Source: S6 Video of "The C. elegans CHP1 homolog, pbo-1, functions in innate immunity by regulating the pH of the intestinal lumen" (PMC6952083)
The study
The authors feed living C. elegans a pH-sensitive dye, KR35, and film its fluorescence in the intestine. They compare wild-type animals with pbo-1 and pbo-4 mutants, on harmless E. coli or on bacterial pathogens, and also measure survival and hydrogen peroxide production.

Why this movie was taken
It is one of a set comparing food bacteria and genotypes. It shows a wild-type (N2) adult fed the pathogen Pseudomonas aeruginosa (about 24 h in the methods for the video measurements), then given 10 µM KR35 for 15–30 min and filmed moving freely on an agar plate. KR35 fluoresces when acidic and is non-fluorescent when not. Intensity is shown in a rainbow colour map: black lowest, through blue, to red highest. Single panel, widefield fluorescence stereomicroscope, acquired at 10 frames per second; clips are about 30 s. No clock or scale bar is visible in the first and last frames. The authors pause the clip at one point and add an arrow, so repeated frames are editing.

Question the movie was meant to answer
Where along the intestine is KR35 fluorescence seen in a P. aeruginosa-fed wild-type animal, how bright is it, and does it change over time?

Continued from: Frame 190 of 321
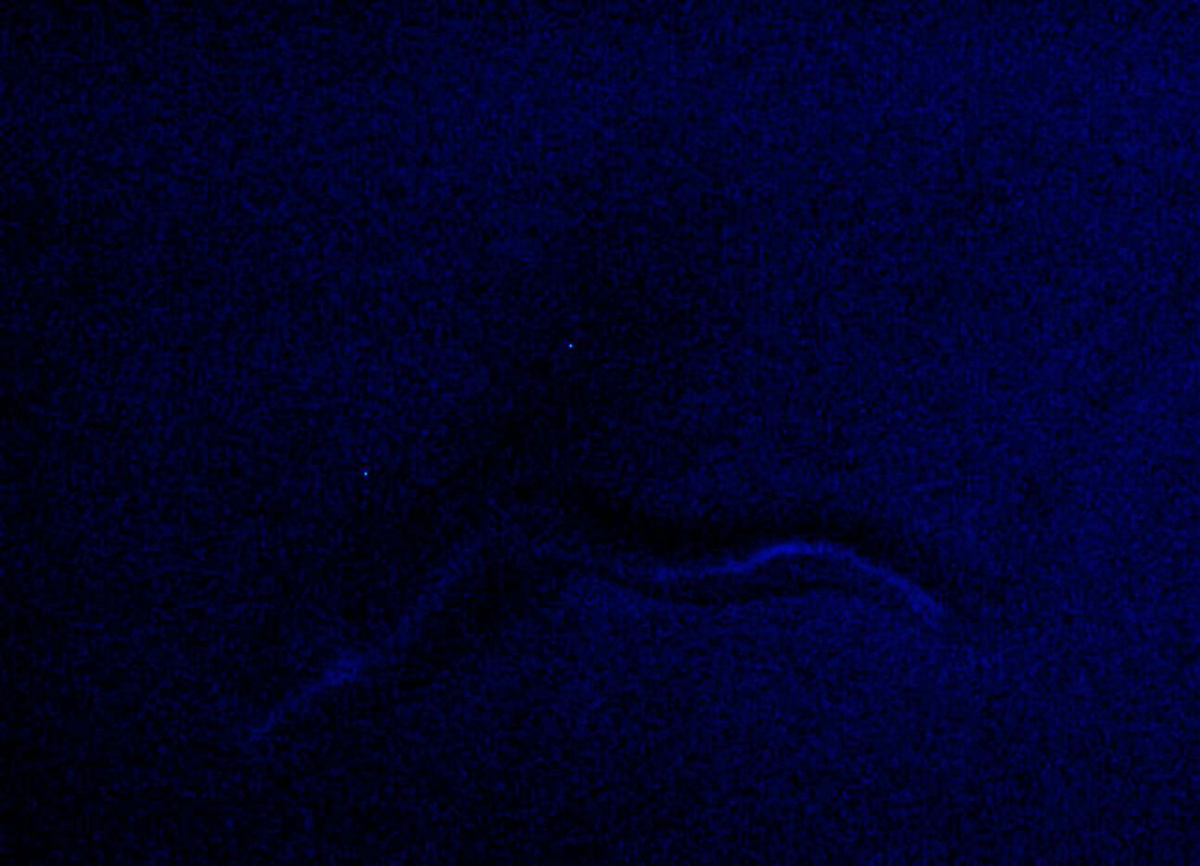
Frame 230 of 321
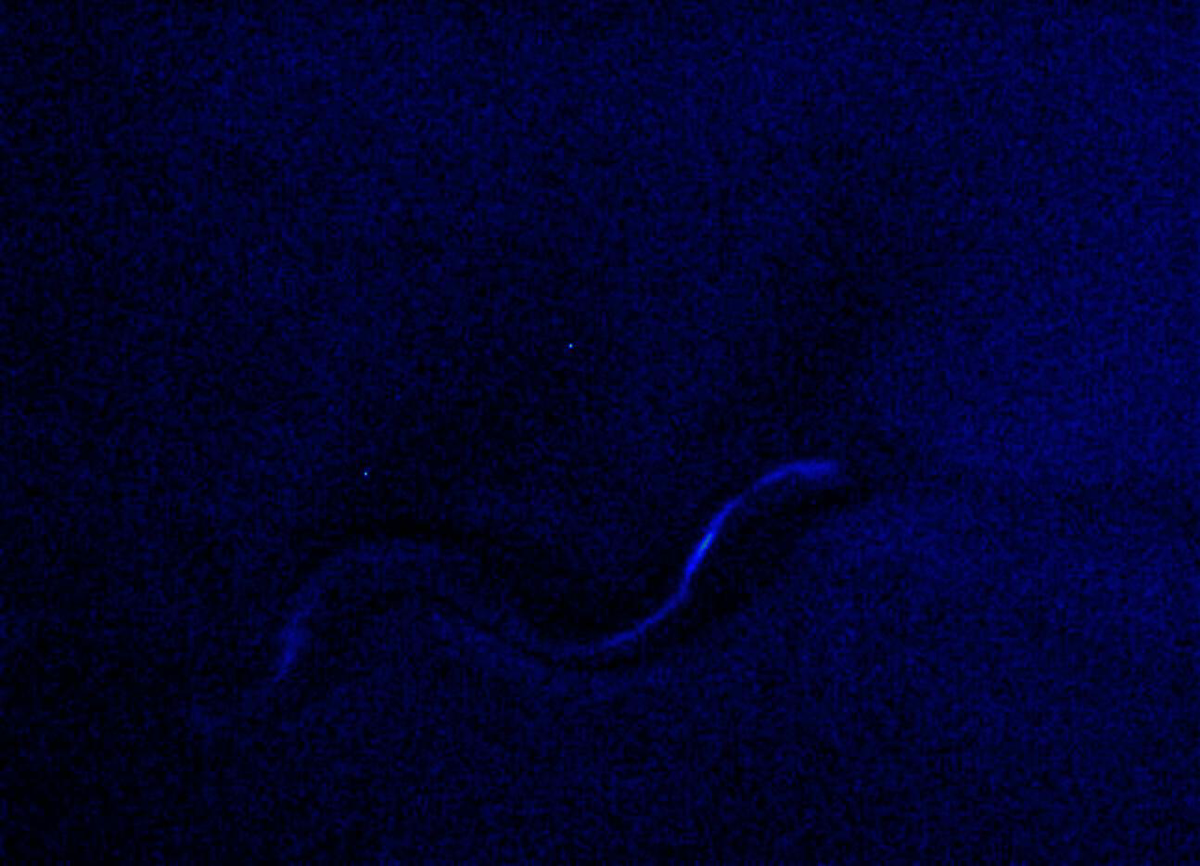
The infected gut keeps rebuilding its acid store in the posterior half, now as a concentrated band rather than an even thread. KR35 peaks in a short stretch ahead of the tail, brightening within about 1.3 s and easing over the next second, lowest as the whole animal is displaced. It then returns, apart from one doubled moment, to about the same level by the end, while the terminal stretch behind it gains slowly.

This peak stays about a fifth to a quarter of the gut's length from its rear end as body bends pass through it, so it belongs to a particular gut region and not to the bend itself. The flicker does seem to follow posture: the signal is narrow and bright where the body is straighter, broader and dimmer on the curve. Compression of contents or focus therefore probably modulates a slower refilling by proton secretion or backflow.

The band reaches further into mid-body at the end, but the spot behind the pharynx stays weak: there is no second anterior shift. The animal crawls head first, interrupted by probable plate movements, and the tail does not visibly contract.

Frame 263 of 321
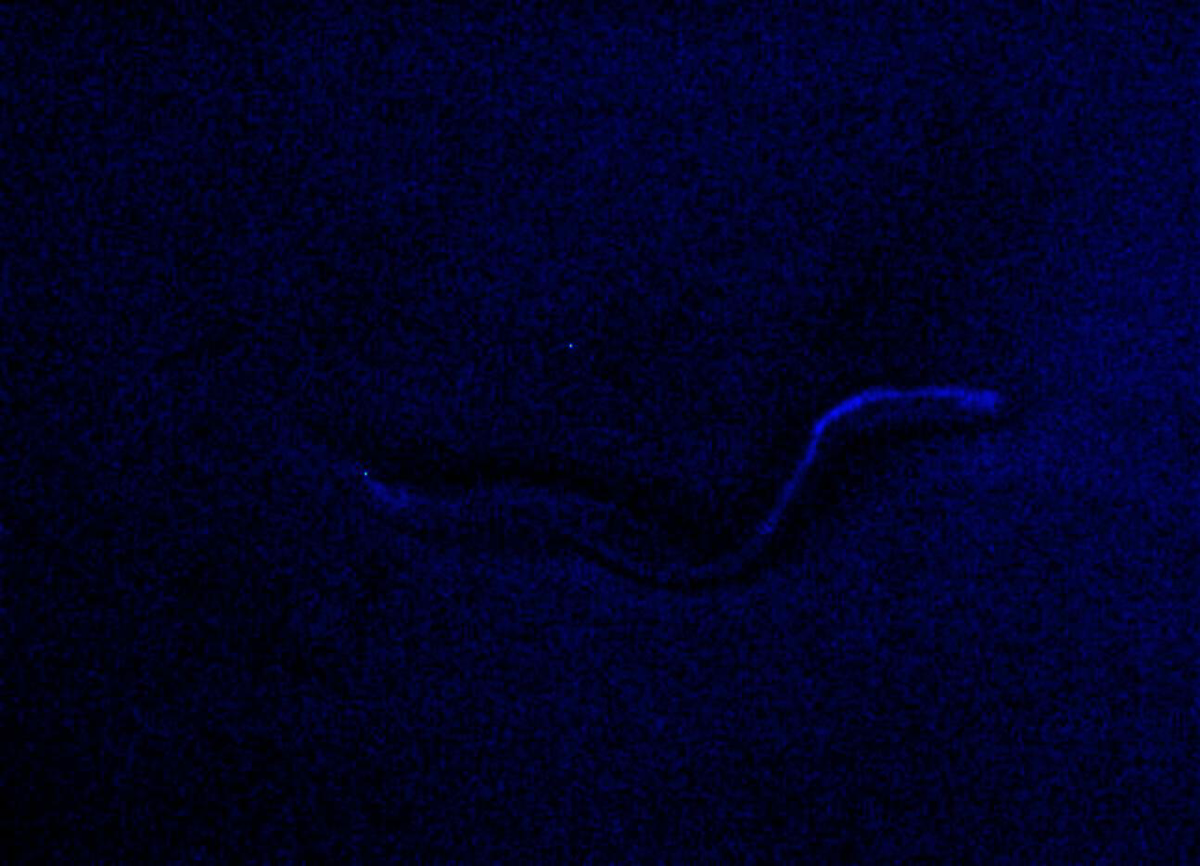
The infected gut keeps its acid in the posterior half, but the concentrated band flattens instead of continuing to build. KR35 peaks just ahead of the tail at first, weakens within half a second, then forms a more even stretch reaching the tail, while the mid-body thread fades. The terminal gut brightens briefly and dims again. Mixing of dye-bearing fluid along the lumen would explain this, as could changed posture or focus; it is not clear evidence of lost proton secretion.

The change accompanies a probable short reversal, the first convincing one here: after a brief advance, bends shift headward along the body as the tail backs out beyond the rear bend and the head retracts. Plate movement may add displacement but would not change posture this way. Near the end the animal moves forward again.

The spot behind the pharynx only flickers, and the final bright point at the head is a fixed camera speck, so there is no second anterior shift. No posterior body contraction is evident.

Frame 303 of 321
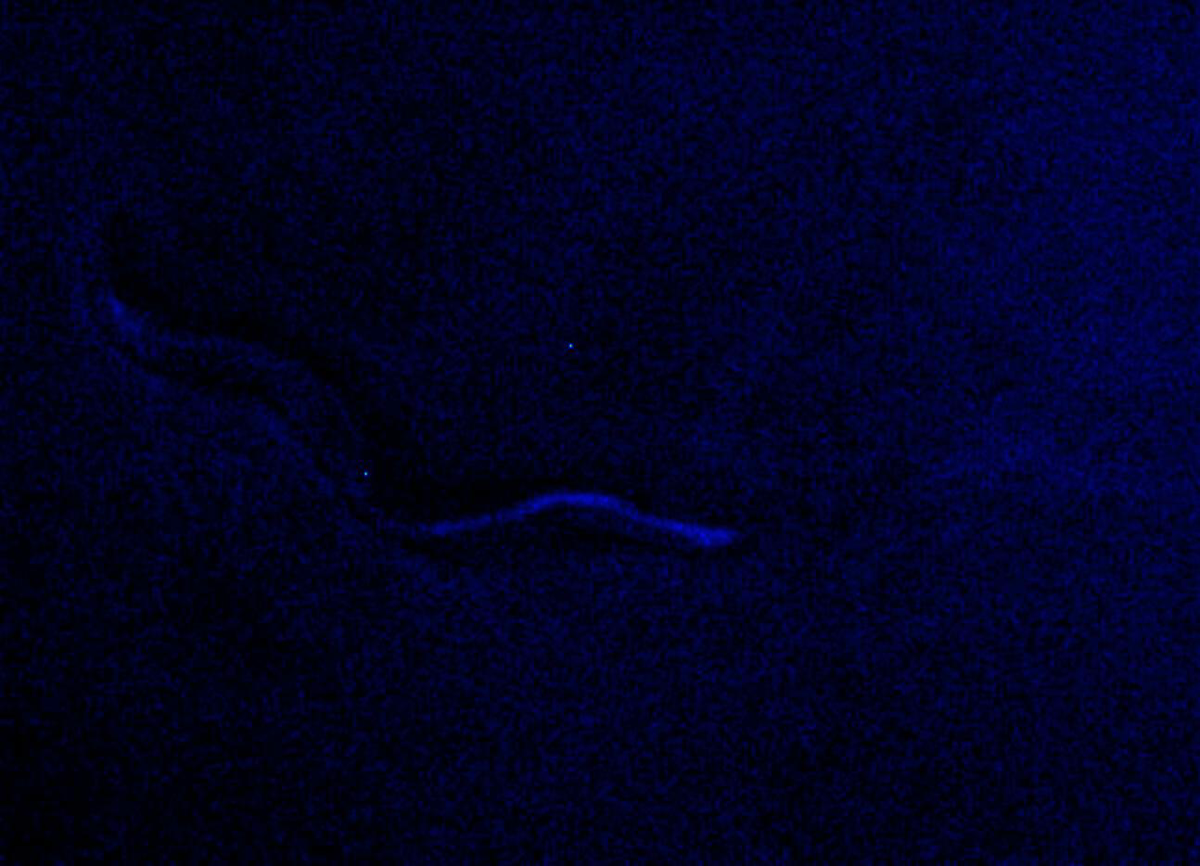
The infected gut holds its acid in the posterior half without sending it forward. KR35 rises within about 0.6 s to a sharp peak ahead of the tail, its highest level since the anterior shift, but this lasts only a few tenths of a second: about a third is lost within 0.2 s, and the rest fades unevenly into a fairly even, weaker band reaching the tail. The peak lies at about the same distance from the tail as before and is highest where that gut region is straight, then weaker as it enters a bend. Such a brief, local peak again favours compressed contents or focus over a burst of proton secretion.

The animal has resumed sustained forward crawling: its tail follows the curves already taken by the body, so the reversal was short and locomotion remains coordinated.

The spot behind the pharynx sharpens briefly but stays weak, and the tail does not clearly contract. Only about 16 s have played since the anterior shift, so the absence of a second one is expected if the cycle is near 50 s, and does not show a rhythm defect.

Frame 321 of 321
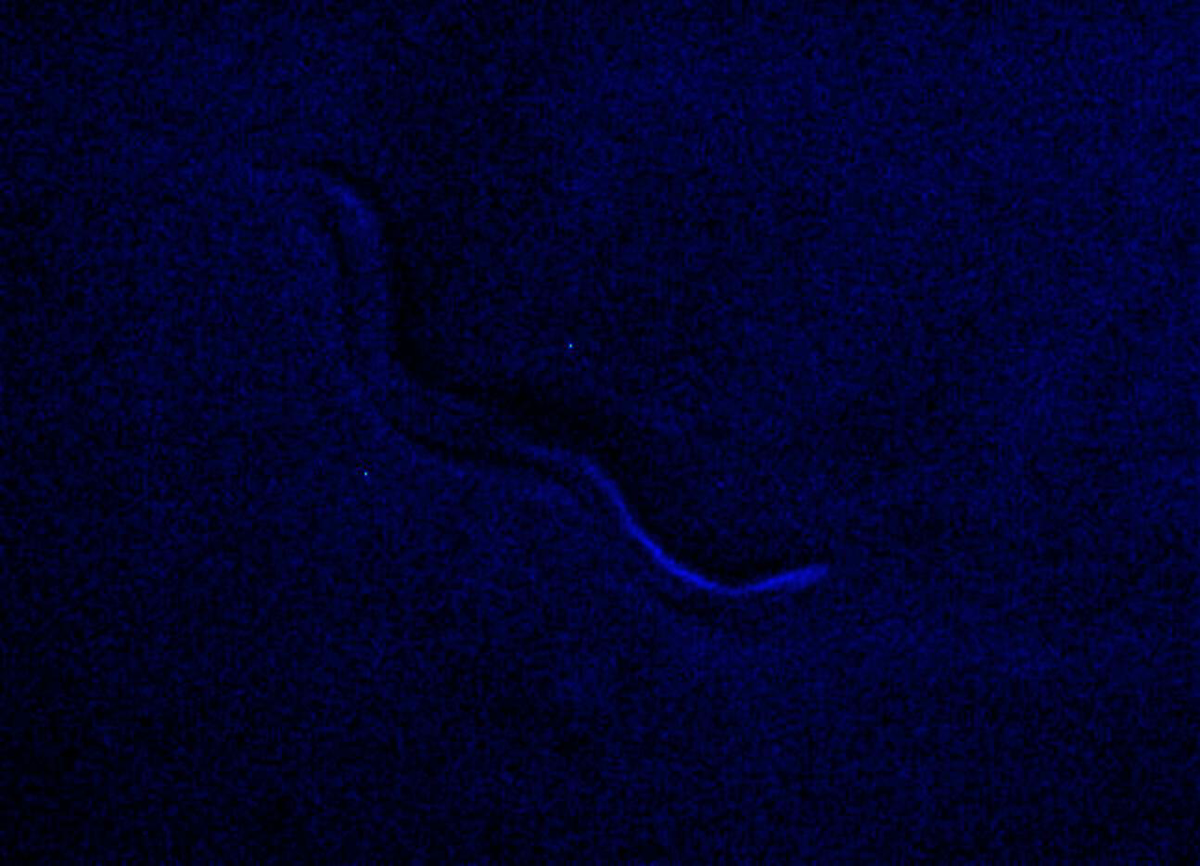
The infected gut ends the movie in its posterior-acid state, still without a second anterior shift. KR35 stays in a band reaching the tail, and over the last second or so the thread ahead of it becomes easier to trace toward mid-body. It remains weak and shows no advancing front, so slight forward mixing or better focus is likelier than renewed fluid transport. The band stays fairly strong as a gentle bend passes through it, so its link with straightness looks looser than I suggested. The spot behind the pharynx stays faint, and the tail does not clearly shorten.

Body bends pass tailward, showing coordinated forward crawling, while an early tailward displacement of the whole animal is probably plate movement.

Overall, this wild-type animal on *P. aeruginosa* keeps posterior acidity and produces one transient anterior shift. About 18 s after it, the clip is too short to measure the rhythm, and its modest brightness cannot separate pH from dye uptake without comparison movies.

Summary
The intestine of this wild-type adult keeps an acidic lumen, strongest at the rear, and briefly sends acidity to its front. Other work links this shift to the roughly 50 s defecation cycle. From 0 to 7 s (clip time), KR35 is highest in the posterior lumen and fades forward; most abrupt losses accompany whole-animal displacement and are probably blur. By about 10 s, brightening sweeps from mid-gut to the foremost intestine within about half a second as the posterior dims and the gut shortens by roughly 6–9%. Muscle contraction probably pushes acidic, dye-bearing fluid forward, though local proton secretion may add to it. An editing pause adds 3 s to this event. The anterior peak collapses within 0.7 s of motion resuming, ending by about 14.5 s, and a low-signal phase follows at about 16 s. From about 16 to 23 s, the posterior half brightens again, probably through proton secretion or backflow, then mostly holds a weaker, more even band until 32 s, apart from a brief peak near 27 s. No second shift occurs. The animal mostly crawls forward, with one probable short reversal at about 23–26 s.

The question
KR35 fluorescence is mainly in the posterior intestinal lumen, with a weak thread forward and a faint spot behind the pharynx (frames 1, 47, 190, 321). It is modest, mostly in the lower part of the intensity scale; the authors' wild-type animal on OP50 (S1 Video) reaches the top of the scale along much of its gut, and its shift lasts about 4 s without the pause, against about 1.4 s for the bright anterior spot here. It does change: one transient anterior shift appears by frame 106, ends by frame 146 and has dissipated by frame 163, followed by partial posterior recovery (190–230). The movie answers location and change clearly for this animal, but brightness only partly, because pH cannot be separated from dye uptake, focus or blur (frame 70), and background levels differ between clips, so display scales may too. With one animal and one event, it cannot show whether *P. aeruginosa* alters acidity or rhythm; that needs more animals on each food.

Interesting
1. The posterior lumen refills over seconds but does not regain its original terminal peak; the signal becomes a longer band, with its peak for a time about a fifth to a quarter of the gut's length from the rear. Slow proton secretion, mixing or dye loss could explain this. Confidence is moderate for the redistribution, low for the cause. Test: ratiometric pH imaging beside a pH-insensitive dye over several cycles, with reduced V-ATPase.

2. The gut shortens and its rear kinks as the acid front moves forward, then lengthens by about a tenth as the flash ends. A body contraction may drive the shift and its relaxation end it. Confidence is moderate for the length change, low for which muscles act, because head bends and crawling also change posture. Test: brightfield and KR35 imaging together in restrained animals, adding *aex* mutants defective in the anterior contraction.

3. Posterior brightness often varies with body bending, though the link looked looser at the end. Locomotion may squeeze and mix gut contents, or merely change focus. Confidence is low. Test: compare paralysed and crawling animals, using an inert luminal dye and volumetric imaging.

